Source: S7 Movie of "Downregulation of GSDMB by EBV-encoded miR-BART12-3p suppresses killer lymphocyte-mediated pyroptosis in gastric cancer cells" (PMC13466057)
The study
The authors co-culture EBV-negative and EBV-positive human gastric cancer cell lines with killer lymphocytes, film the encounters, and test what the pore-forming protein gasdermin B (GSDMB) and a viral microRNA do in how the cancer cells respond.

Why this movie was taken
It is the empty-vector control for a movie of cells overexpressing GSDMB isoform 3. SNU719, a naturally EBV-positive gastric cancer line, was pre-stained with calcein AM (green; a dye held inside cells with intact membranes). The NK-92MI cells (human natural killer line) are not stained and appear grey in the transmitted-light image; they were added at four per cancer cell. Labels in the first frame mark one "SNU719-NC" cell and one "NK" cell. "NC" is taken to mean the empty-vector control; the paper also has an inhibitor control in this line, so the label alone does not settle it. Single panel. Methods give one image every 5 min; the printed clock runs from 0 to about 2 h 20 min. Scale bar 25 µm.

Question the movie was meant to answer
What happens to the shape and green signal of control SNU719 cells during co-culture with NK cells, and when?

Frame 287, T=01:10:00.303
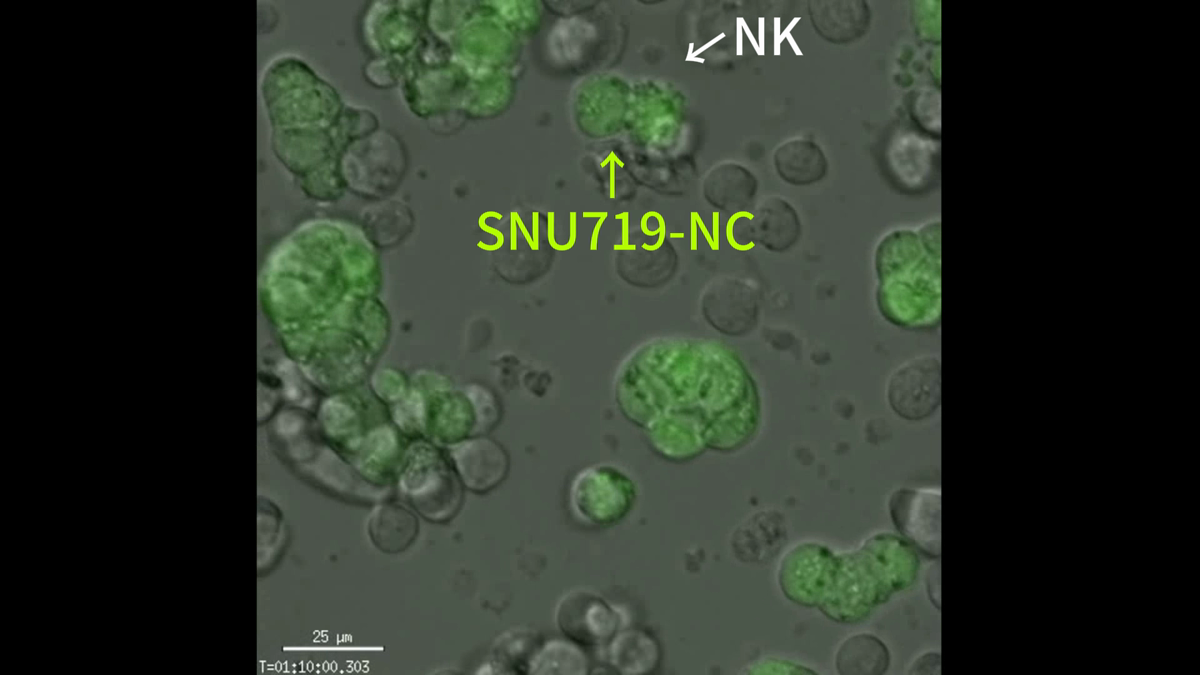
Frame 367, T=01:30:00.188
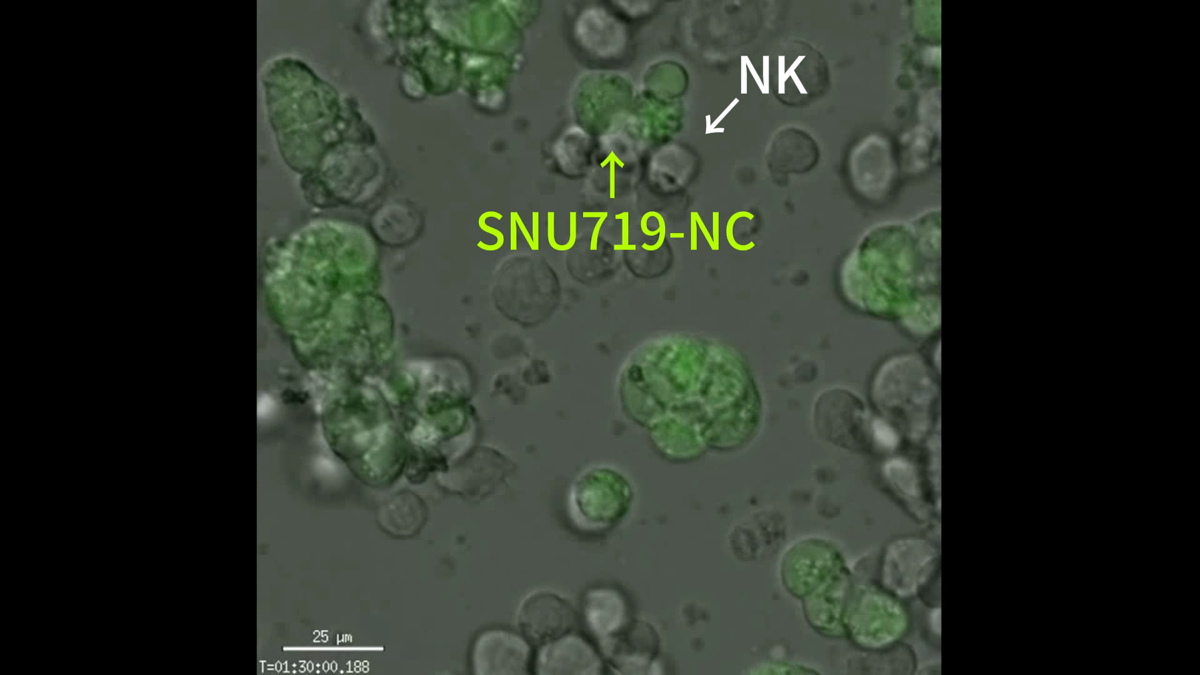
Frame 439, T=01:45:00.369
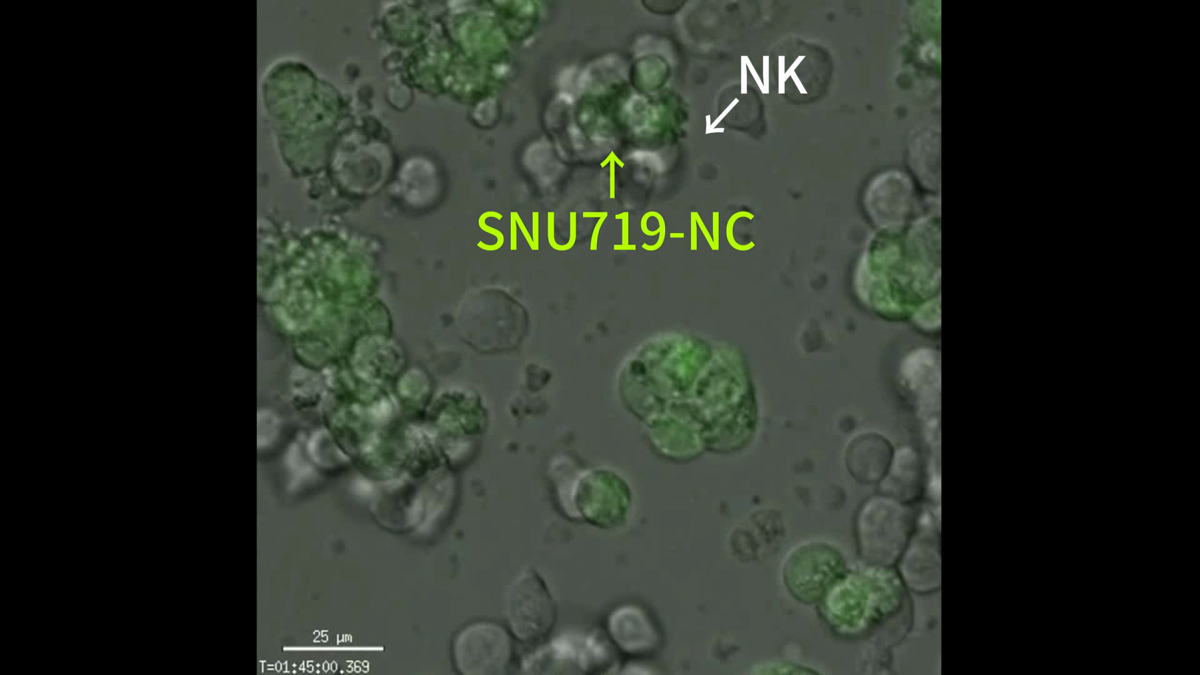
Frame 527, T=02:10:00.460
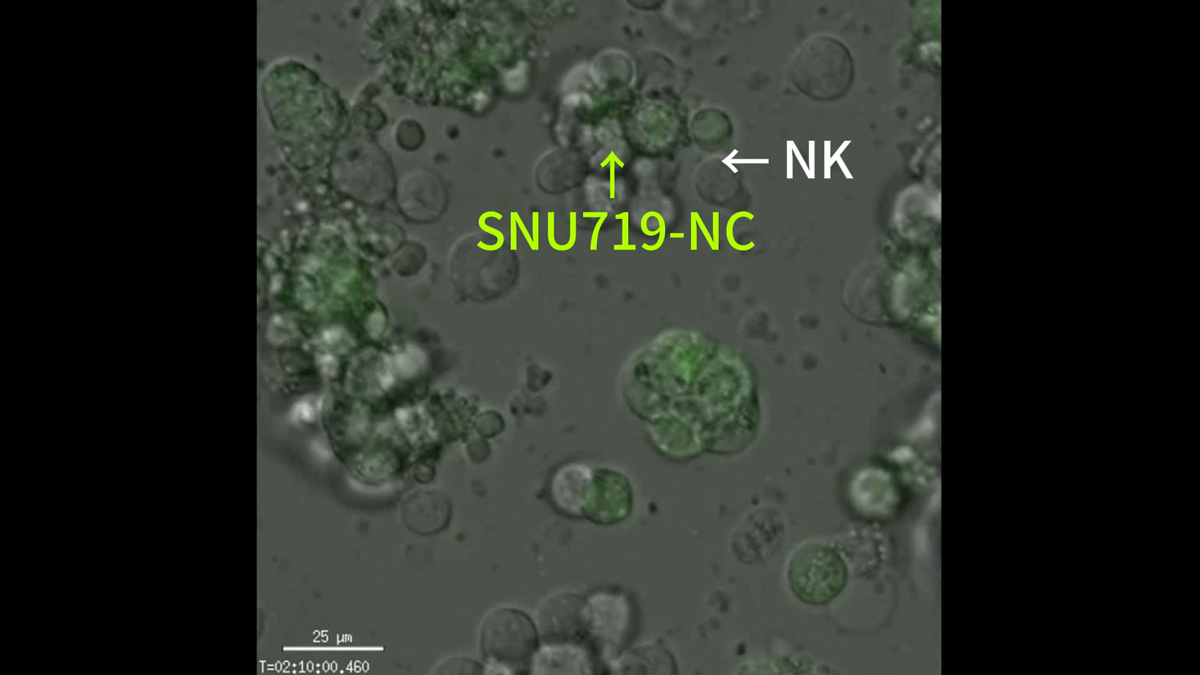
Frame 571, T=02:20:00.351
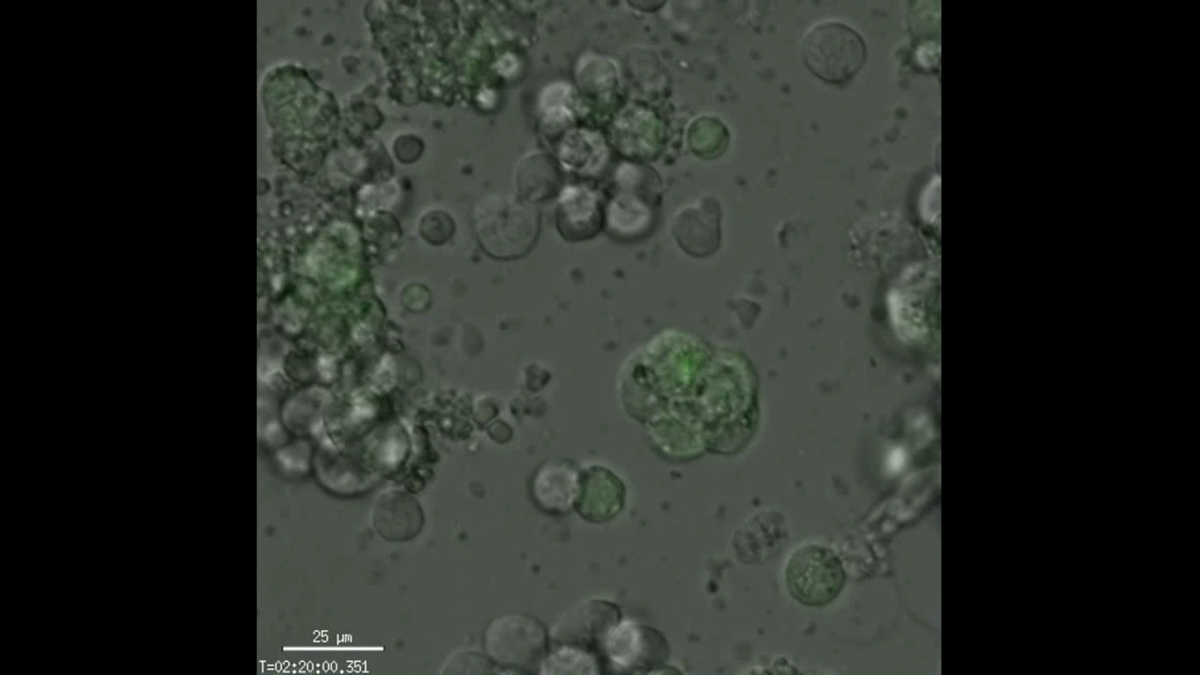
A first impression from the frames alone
A calcein-free balloon expands from a granular remnant in a control target. Seen: after the knobbly lobes contract and a dye-holding body separates, a very faint thin-walled sphere grows (notes: about 15, 18, then 20 µm) next to scattered granules, while its outline weakens. Knowledge: expansion without retained small dye fits a permeable, osmotically swelling membrane. Inference: apoptosis-like fragmentation comes first and lytic swelling second, so the same target may use both routes in sequence. Late perforin, endogenous gasdermin or plain secondary necrosis could do it. A swelling NK cell is also possible.

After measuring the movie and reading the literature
Dye-free balloon beside cell debris, owner unknown
Late in one control film of killer cells attacking virus-positive cancer cells, a single clear, dye-free bubble swells beside grey debris, but the film cannot tell whether it belongs to a dying cancer cell or a dying killer cell, and similar clear bubbles form from unstained cells in another film.

Two tests decide this claim, and neither favours it. Ownership cannot be tested without membrane labels. The indirect test, whether the target's dye falls as the balloon forms, came out against it. What follows concerns one balloon in one movie.

Killer lymphocytes can leave a target shrunken and knobbly (apoptosis) or swollen and leaking (lysis). The first reader saw a control SNU719 cell that seemed to do both, ending with a colourless balloon.

The balloon is real. The file contains 29 images five minutes apart, and four show a thin circular wall darker than blank background. It grows from roughly 10-17 µm, depending on the fit, to about 20-21 µm and fades; one of two fits dips at 135 min. Its interior has no calcein signal, while the neighbour stays green.

The story told about it is weak. The target is a three-lobed group whose middle and right lobes become knobbly. Between 115 and 120 min the scene rearranges: bright bodies carrying the green move up and out of focus, leaving grey granules below. Green from the dying group, relative to the neighbour, did not fall at that moment (1.13, 1.22, 1.28). The dye left with the bodies; nothing shows that the granules and balloon ever held it. Unstained NK cells had been pressed against the same edge.

Other movies sharpen the doubt. A dye-free balloon on a proven SNU719 remnant appears in 0 of 5 other movies, by eye in sampled frames. When SNU719 cells balloon in S8 and S14, the balloons are green at first. In S14 three unstained, NK-like spheres appear with no green; one, 16.7 µm wide, is seen forming. Their outlines are stronger and they enclose their contents, so the match is imperfect.

I give about 50% to a dying NK cell, 40% to a dye-depleted SNU719 fragment and the rest to optics or a flattened cell. Gasdermin, perforin and passive swelling are untested.

The paper's Fig 4F Vector picture appears to be this field later. Near the same place the authors mark a dye-free granular body as non-pyroptotic, and no balloon is visible. They plot a low, non-zero pyroptotic fraction for this arm but, in the passages read, do not describe the sequence. Apoptosis followed by lysis after killer-cell attack is already documented with a caspase reporter, as is ballooning secondary necrosis. What remains is one ordinary-looking late event whose owner is unknown.

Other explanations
1. NK cell ballooning (about 50%). For: unstained NK cells lay against the lower edge at 105-115 min, at the future balloon site; in S14 an unstained irregular cell becomes a clear-walled sphere with granules, 16.7 µm across, and two more unstained spheres are seen, green 13.2-13.6 against 15.7-15.9 in background; dye-free granular cells exist in S7 from frame 1. Against: the S14 spheres have stronger walls and enclose their contents, whereas this balloon is fainter and sits beside the granules; S14 cells are called NK only because they lack stain.
2. Target pyroptosis through residual GSDMB (about 5-10%, part of the target reading). For: SNU719 has weak GSDMB and control arms are not at zero. Against: no evident cleaved band in SNU719 control + NK lanes (by eye); target balloons in S8 and S14 are green when they form, this one is not; the authors mark this area non-pyroptotic.
3. Late perforin damage: not testable.
4. Halo, shadow or compression artefact (about 5-8%). Against: coherent arc in four separate images above blank sites. For: only 2-3 grey levels deep in compressed video.
5. Flattened living NK edge (about 3-5%). Against: no organelles, near-circular, grows and fades.

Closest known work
Nearest opened: PMC9043813: human CD8 T cells killing NALM6 cells; apoptosis then secondary necrosis, with sudden fluorescence loss and larger cell volume, shown with a caspase reporter; it says the method was earlier established for NK cells. Same: killer-cell apoptosis followed by lysis. Differs: T cells, leukaemia line, identity proved. Also opened: PMC5216131: caspase-3-cut DFNA5/GSDME turns blebbing into ballooning secondary necrosis in time lapse. Differs: no NK cells, and the source blot shows no evident GSDME in these lines. Abstracts only: PMC10657445, PMC12401683 (NINJ1 in secondary necrosis and apoptotic-body lysis); PMC7904868 (antibody-driven NK fratricide). Left as new: only a single unexplained example in EBV-positive gastric cancer cells with NK-92MI, with the owner unproved.

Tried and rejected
Free circle fits were unstable (radii 21-39 px) and rim fitting failed at 120 min; constrained fits still disagree by up to about 6 µm at 125 min. "Balloon forms as target dye is lost" was tested with neighbour-normalised green and not supported. A second pale bubble at the right edge of S7 beside another green target at 115-130 min, with grey granular debris at 135-140, was not counted because its owner is equally unclear; an arc near the right edge at 140 min was not followed. An NK-free control could not be run: none is listed.

